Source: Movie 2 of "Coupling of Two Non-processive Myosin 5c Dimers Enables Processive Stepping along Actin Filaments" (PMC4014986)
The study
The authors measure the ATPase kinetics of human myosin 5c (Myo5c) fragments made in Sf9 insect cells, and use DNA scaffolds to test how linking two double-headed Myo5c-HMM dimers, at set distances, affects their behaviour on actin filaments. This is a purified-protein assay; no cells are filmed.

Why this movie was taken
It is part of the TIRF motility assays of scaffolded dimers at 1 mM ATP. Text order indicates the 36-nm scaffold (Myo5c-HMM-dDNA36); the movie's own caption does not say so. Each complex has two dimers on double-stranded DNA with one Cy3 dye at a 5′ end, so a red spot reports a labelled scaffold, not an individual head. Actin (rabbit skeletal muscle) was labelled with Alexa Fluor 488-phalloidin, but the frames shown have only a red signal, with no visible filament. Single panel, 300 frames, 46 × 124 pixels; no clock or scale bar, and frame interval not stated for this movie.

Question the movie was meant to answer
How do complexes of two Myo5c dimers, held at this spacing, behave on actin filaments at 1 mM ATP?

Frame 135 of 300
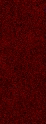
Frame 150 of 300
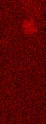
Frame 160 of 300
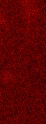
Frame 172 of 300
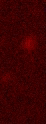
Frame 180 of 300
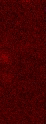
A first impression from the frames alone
Two-dimer Myo5c complexes repeatedly advance the same way along one line at 1 mM ATP. Seen in frames and notes: Cy3 advances over successive frames at 153-158, 173-179 and 186-190, by about two to three spot widths, always toward the end where the first strong source lay. The side complex holds its place, so drift does not explain the advance. Established: a low-duty motor should rarely keep hold of actin alone. Inference: one dimer keeps the scaffold attached while the other rebinds. Single identities are not certain, and the movie has no single-dimer control.

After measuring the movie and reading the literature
Paired weak motors walk one way on actin
On one line in this movie, 12 of 27 tracked spots carrying paired weak motors moved clearly one way and 2 the other, which is the paper's own headline result, and the same movie appears to be plotted in its Figure 6A.

Myosin 5c spends much of its cycle off actin, so a lone dimer should bind and fall away rather than walk. The movie asks whether tying two dimers together on DNA changes that. Three things cannot be tested here: no actin is visible, there is no scaffold with a dead partner, and the single-dimer movie is not shown to be at the same ATP. What follows supports movement, not its cause.

Movement is there. Brightness changes trace one curved ridge, and a kymograph along it has slanted streaks absent from a parallel line. Of 27 linked tracks, 12 shift clearly toward the top, 2 away and 13 hardly at all; none of 200 frame shuffles gives such an excess. In the flagged window it is 4 of 6. The cleanest run, frames 153-160, is linear to under a pixel, and the side spot holds still, so drift is out. The first reader's 'always' is too strong, and some links may join different molecules: with tighter linking the count falls to 6 against 1 of 22, no longer significant by a sign test, and only 1 of 5 in the window. Reversing long blocks of frames gives a borderline p of 0.05.

Both other scaffold movies lean one way, 9 of 12 and 4 of 9 with none reversed, though the second is too few for a sign test. Single dimers in Movie 1 give 0 of 34 clear shifts, and no bias at any setting. Artificial runs added to Movie 1 were found when bright and missed when dim, so faint runs are not excluded. Some single dimers stay bound for about 65 frames, longer than I would expect at high ATP, which weakens this control.

That one dimer holds on while the other rebinds is a fair inference, but it is not seen. More than two dimers per spot, or a filament bundle, remain open.

None of this is new. It is the source paper's title; its Results cite this movie, Figure 6 plots speed and run length, and Figure 9 draws the mechanism. The left kymograph of Figure 6A appears to be this movie. A 2024 paper treats it as established.

A side note: scaled by eye from Figure 6A, 13 hand-picked runs average about 240 nm/s, against 100 reported. A scale slip or my selection is the likelier cause.

Verdict: directed motion confirmed on this one line, cause untested here, already the paper's central result.

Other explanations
1. Chance chains of separate landings. For: overlapping landings, long single shuffled links, weaker bias with tight linking. Against: the shuffled direction excess never reaches the observed one (0 of 200), and run 153-160 is linear to 0.8 px. About 4% for the whole effect; likely for some individual links, such as 169-175.
2. Stage drift. Against: static side spot. Under 1%.
3. Larger aggregates, or more than two dimers per spot. For: track brightness varies about threefold (1.9-5.6), and the gel in Figure 5B still has a free HMM band. Against: illumination flickers, so brightness is a poor counter. About 10-15%, not excluded.
4. A bundle of parallel filaments instead of one filament. Not testable without the actin channel. About 10%.
5. Single dimers also run. Against: Movie 1 shows no directed motion at 8 px (0 of 34). For: 6 of 34 tracks there shift 3 px or more one way against 2 the other (p=0.29; with tight linking 6 v 1, p=0.125), and the ATP is not shown to match. About 5%.

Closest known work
Nearest, opened: PMC4014986, the source itself. Same scaffolds, ATP, movie and claim. Left as new: nothing biological; only the direction test against shuffles and the by-eye scale note.

PMC11008601 (opened, passages): 2024 Myo5c-HMM study that states as known that Myo5c is a low duty cycle motor and that two or more linked HMMs move processively; cites the source. Differs: it studies light chains and tropomyosin.

PMC5491783 (tried, not in the open collection): 2017, small teams of myosin Vc motors on actin bundles; known to me only from its citation in PMC11008601.

PMC4377546 (abstract in search only, not opened): myosin V and VI on DNA nanostructures move in one direction; different motors.

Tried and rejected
- Drift: rejected, static side spot.
- Duplicate or spliced frames: none; black frame 242 lies outside the window.
- Parallel line off the filament: no directional signal.
- Longest link as a test: uninformative, shuffles can exceed it.
- Sign test with tight linking: not significant in Movie 2 (p=0.07-0.22 over thresholds), Movie 3 (p=0.25-0.5) or Movie 4 (p=0.125), although the shuffle excess is still never matched.
- 40-frame block reversal: p=0.05 in Movie 2.
- Movie 1 was first tested at a higher threshold than Movie 2; repeated at 1.0 and 2.5, no bias appears.
- Added artificial runs in Movie 1: found at amplitude 10 and 20, missed at 5. Dim runs in Movie 1 are not excluded by the tracks at the high threshold.
- Speed anomaly: not pursued, the scale is by eye.
- A check failed on a syntax error.

